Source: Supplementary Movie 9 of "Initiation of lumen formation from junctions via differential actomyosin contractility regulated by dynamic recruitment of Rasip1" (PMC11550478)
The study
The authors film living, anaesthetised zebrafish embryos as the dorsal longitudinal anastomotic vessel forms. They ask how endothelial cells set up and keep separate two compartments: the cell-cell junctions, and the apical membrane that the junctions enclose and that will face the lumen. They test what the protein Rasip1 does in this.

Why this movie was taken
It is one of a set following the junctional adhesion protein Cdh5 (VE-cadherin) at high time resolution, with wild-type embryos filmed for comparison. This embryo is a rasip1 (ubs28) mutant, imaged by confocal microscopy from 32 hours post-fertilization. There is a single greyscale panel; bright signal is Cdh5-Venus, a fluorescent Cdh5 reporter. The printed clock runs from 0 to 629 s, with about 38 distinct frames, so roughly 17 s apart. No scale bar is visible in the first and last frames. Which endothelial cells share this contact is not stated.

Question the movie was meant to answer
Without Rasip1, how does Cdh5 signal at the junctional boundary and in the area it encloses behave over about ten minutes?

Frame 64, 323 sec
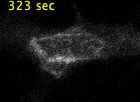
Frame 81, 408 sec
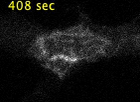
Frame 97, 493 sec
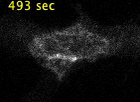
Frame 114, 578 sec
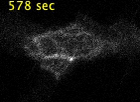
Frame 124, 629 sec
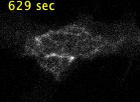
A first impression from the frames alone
A Cdh5 strand forms across the enclosed membrane and partly fences off a dim pocket. Frames: a faint line appears at about 493 s, is clear at 510 s, is sharpest at 561 s and curves toward the accumulation at 578 s. It borders a pocket that is dimmer than the rest of the interior, and the pocket refills as the strand weakens. In the same window a thin line closes the blunt end (544-561 s), so the pocket is briefly outlined on most sides. Inference: the ring may be trying to subdivide, making a small ring that clears Cdh5 locally but cannot hold its wall. If so, the mutant cells can still clear Cdh5 in small domains, and what fails is keeping one continuous domain. Established knowledge: reticulated junctions inside the apical compartment are reported for rasip1 mutants, but strand formation coupled to local, reversible clearing is not described in the background. A membrane fold could look the same.

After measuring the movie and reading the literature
Cadherin strand inside mutant ring, no proven clearing
In one zebrafish vessel lacking Rasip1, a thin line of the junction protein Cdh5 really appears inside the area that should be clear, but the dim patch beside it was already dim earlier and is not unusual for the ring, so the line is not shown to create a cleared mini-compartment.

When two endothelial cells join, Cdh5 normally moves to a ring and leaves the enclosed apical membrane clear. In rasip1 mutants it persists or returns inside. The first reader saw a Cdh5 strand cross this membrane late in Movie 9 and proposed that it fences off a pocket that clears and then refills. This is one event in one ring.

What could not be tested comes first: the strand's origin, because this embryo has no photoconversion, membrane or myosin signal; and its absence in wild type, because the ridge test there was swamped by the boundary.

The strand itself is real. A fixed path gains from about zero over its flanks at 306-357 s to 33-55% at 476-595 s, and ranks at percentile 0.995 or above in held-out frames. It builds gradually from about 459 s, with an earlier hint at 374-391 s. Other persistent ridges occur in the ring.

The clearing idea fares worse. The pocket averages 0.92 of the interior mean at 306-340 s, 0.86 while the strand is weak, 0.82 while it is present, and 0.95 in the last two frames. That mild deepening and rebound fits the proposal, but most of the dimming comes before the strand, 8-20% of 108 other interior discs are dimmer in every window, and an unfenced spot is dimmer throughout. Strand and pocket correlate at -0.48, yet their frame-to-frame changes do not (-0.11), and 20 of 90 other discs correlate as strongly. The first reader's own refutation, dimming within the range of other interior patches, is met.

The line said to close the blunt end is the old junction, left inside a new outer boundary; the authors mark this in Fig. 4C. A similar doubling on the upper side at 391 s and from 442 s suggests the strand is partly old junction too, but it is interrupted at 408-425 s, and interior peaks existed before. I lean to detachment over condensation in place, without proof.

The source paper covers this: the movie is titled linear Cdh5 fragments, and the text says such fragments detach and move inward while new Cdh5 is deposited outside. It also reports Podxl1 aggregates between reticulated junctions. An earlier paper on the same allele reports ectopic VE-cadherin within rings and transient luminal pockets. Coupled strand and clearing was noted in 0 of 5 other movies opened, but never measured there. What remains new is a weak, unlinked pocket, so I score it low.

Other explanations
1. In-place condensation of interior Cdh5 clusters: the main alternative origin, already counted within the best reading (about 40% of it). For: the older interior peaks and convergent Cdh5 flow in Fig. S3B. Against: the new peak appears close inside the boundary. No flow tracking was done here.
2. Membrane fold or overlapping sheets in a flattened stack (about 9%). For: single channel, z-stacks flattened by projection. Against: nothing direct; not testable here.
3. Ring subdividing into a small ring that clears Cdh5 locally (about 5%). For: pocket outlined on most sides at 561-578 s; pocket 0.86 to 0.82 with strand, 0.95 after. Against: dimming comes first, equally dim places lack a strand, and the coupling tests fail.
4. Noise or compression (under 1%): excluded by held-out frames.

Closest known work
Nearest: PMC11550478 (opened), same embryo and movie: linear Cdh5 fragments, detachment, new outer boundary. Left over: the pocket's time course, a weak and uncoupled dimness in one ring. PMC8380458 (opened): same allele, ectopic VE-cadherin inside the ring in about 53% of anastomosis events, and transient luminal pockets in ISVs; differs in not tying a strand to Cdh5 dimming over minutes in the passages read. PMC11564304 (opened): heg1/krit1 mutants with multiple loops and fragmented apical domains, interiors largely cleared, explicitly contrasted with rasip1. PMC6119192 (abstract only): junction-based lamellipodia form a new junction ahead of the old one, an analogue of the doubled boundary.

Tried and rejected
Consecutive-frame drift estimate was noisy, replaced by local registration. First per-frame ridge scan mostly picked boundary structures. Cross-movie ridge scan uninformative for wild type and weak for Movie 8. Strand-pocket Spearman p of 0.03 rejected as a test because the series drift slowly; differencing, circular shifts and sham discs do not support coupling. My first statement that the pocket does not deepen at all was too strong: the fixed disc deepens slightly. Movie 4 too coarse, Movie 14 viewed only by eye.

